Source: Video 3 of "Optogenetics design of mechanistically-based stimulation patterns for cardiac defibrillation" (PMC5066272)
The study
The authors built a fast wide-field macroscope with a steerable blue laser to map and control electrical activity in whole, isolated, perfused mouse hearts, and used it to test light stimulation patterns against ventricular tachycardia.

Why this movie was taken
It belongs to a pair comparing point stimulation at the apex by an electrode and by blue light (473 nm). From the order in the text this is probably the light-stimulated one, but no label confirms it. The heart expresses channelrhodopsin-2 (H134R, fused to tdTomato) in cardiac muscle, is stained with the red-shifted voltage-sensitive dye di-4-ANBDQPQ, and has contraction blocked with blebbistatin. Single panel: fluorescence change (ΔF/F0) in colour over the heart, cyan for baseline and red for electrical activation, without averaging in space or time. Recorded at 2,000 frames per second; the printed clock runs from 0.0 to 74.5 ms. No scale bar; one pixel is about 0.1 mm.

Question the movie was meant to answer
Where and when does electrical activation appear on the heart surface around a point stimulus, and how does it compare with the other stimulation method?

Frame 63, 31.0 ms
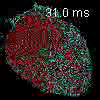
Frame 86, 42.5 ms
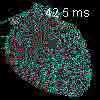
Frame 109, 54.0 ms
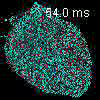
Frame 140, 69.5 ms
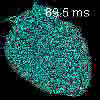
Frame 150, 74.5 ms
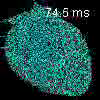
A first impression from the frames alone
Recovery order crosses over: early repolarization follows the wave, but the last traces of depolarization stay where the wave began. Seen: at 31.0-40.0 ms the late-fired base still reads more depolarized than the apical half. From about 51 ms, and most clearly at 68.0-74.5 ms, the basal and central muscle looks closer to rest, and high readings are denser in the apical and lateral half that fired first. Measured in the earlier notes: local duration shortens by about 0.9 ms per ms of later activation, so repolarization is nearly synchronous. Known: coupling makes the first-excited muscle last longer, but mouse apex is usually reported to have strong transient outward current and short action potentials, so a long apical action potential runs against the expected intrinsic gradient. Inference: electrotonic current from downstream muscle overrides that gradient. Lingering channelrhodopsin current near the stimulus could add to it if this is the light-stimulated movie. A larger basal peak could also produce part of the trend by making time-to-half-peak artificially early there.

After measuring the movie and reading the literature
Paced muscle recovers almost together, as already known
In one mouse heartbeat paced by light at the tip, muscle that fires first stays active longest relative to its own peak, so all parts recover at about the same time, while the extra red at the tip late in the movie was already there before the beat.

Two limits come first. The decisive test, pacing the base of the same heart, cannot be run from these movies, and each movie is one beat. The electrode beat also speaks against part of my reading.

The supplement identifies this movie as the light-paced beat and Video 2 as its electrode partner; outlines overlap 98%, so they are probably one heart.

The first half of the observation is real: at 31–40 ms the late-firing base is clearly more depolarized than the apex. The second half, that the last depolarization stays where the wave began, is not shown in this movie. Late on, the early-firing third reads 12 units redder than the late-firing third, but it read 14 units redder before the beat. All 27 early blocks carried that offset beforehand. Once it is subtracted, only 2 of 27 exceed the late-third median at 51–64 ms and 8 of 27 at 68–74 ms; scaling to each block's own peak gives 23 and 13 of 27. In the electrode beat, a residue does survive subtraction (22 and 24 of 27). What makes the offset is untested: noise explains only part of it, and sinus rhythm lacks it (12 of 27, three frames), so incomplete recovery from earlier paced beats remains possible.

The duration statement holds better. Scaled to local peak, duration shortens 0.9–1.0 ms per millisecond of later firing in the light beat and about 1.4 in the electrode beat: 2 of 2 apex-paced beats. The whole-ventricle light beat is also negative, the centre-spot beat indistinct. In sinus rhythm the observed slope is +0.08, although a planted −0.9 slope was detected in 482 of 500 trials, a power figure that ignores spatial correlation. This favours activation order over a fixed apical property. The main caveat is amplitude: the base peaks 1.5 times higher, and fixed thresholds cut the slope to between −0.16, whose interval includes zero, and −0.34. The electrode beat has the larger scaled residue, so channelrhodopsin current is not needed.

Electrotonic coupling is an inference from published work, not something these movies test. The result itself is in print. In the same type of ChR2 mouse heart, duration was slightly longer at the apex under apical pacing and longer at the base under basal pacing. In rat, the slope is −1.03, recovery is nearly homogeneous and the long region moves with the stimulus. The source paper plots only activation for this experiment (Figure 1d); its other main figures show no recovery map.

What is left is a known effect measured once with a light spot, plus an unexplained offset that misled the eye.

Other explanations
Peak scaling only (taller basal peak makes half-peak early): partly true, about 25%. For: fixed-threshold slopes fall to −0.16/−0.34 in the light movie. Against: electrode still −0.55/−0.81; activation still predicts 30% duration after adding amplitude (−1.06). Simulated clipping preserves scaled fractions, but noise does not explain the baseline well, so this is weak support.
Intrinsic long apical action potential: about 10%. Sinus duration at the same positions: rho 0.25 at 50%, 0.00 at 30%; sinus scaled residue +0.018 [−0.022, 0.060]. For it: 30% duration maps correlate weakly with sinus (0.23, 0.18), recovery-time maps 0.37 and 0.50.
Lingering channelrhodopsin current: below 5% as main cause; the electrode beat has the larger residue (+0.108 against +0.054).
True late residue where the wave began: supported in the electrode beat (24 of 27 blocks), not in the light beat (8 of 27).
Motion or bleaching: outline overlap first/last 0.976; bleaching and sub-pixel motion not measured, so not excluded.

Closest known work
Nearest: PMC10196067 (passages opened), ChR2(H134R) alpha-MHC-Cre mouse hearts, Sacconi group: with apex electrode pacing and no light, repolarization duration slightly longer at the apex; with basal pacing, generally longer at the base; sub-threshold light lengthens it further. Differs: duration measured from peak depolarization; no activation–duration slope in the passages read. PMC3792354 (passages opened), rat: slope −1.03 ± 0.59, recovery nearly homogeneous, long region moves with the pacing site, simulations support electrotonic cause; it cites modelling in which coupling masks the transmural gradient in mouse heart. Differs: rat, electrical pacing. PMC13725593 (passages opened), rabbit: steady-state duration not significantly changed by pacing site. PMC9858506 and PMC10250535, mouse, passages opened: no matching pacing test. Left as new: only the slope value for one brief light-spot beat beside an electrode beat.

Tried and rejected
Raw late-map crossover (2 and 8 of 27 blocks after pre-beat subtraction). Pixel noise with clipping as full cause of the offset (partial rho −0.65 remains). Probit of above-threshold pixels: late values fell below baseline, probably from codec smoothing, so not used. End-of-movie baseline: slopes −0.83 and −0.85. Sinus test power: a planted −0.9 slope was detected in 482 of 500 runs, observed +0.08, p 0.76 (shuffling ignores spatial correlation, so power is overstated). Centre-spot movie: no late residue at the early centre (rho +0.23), with rim noise.

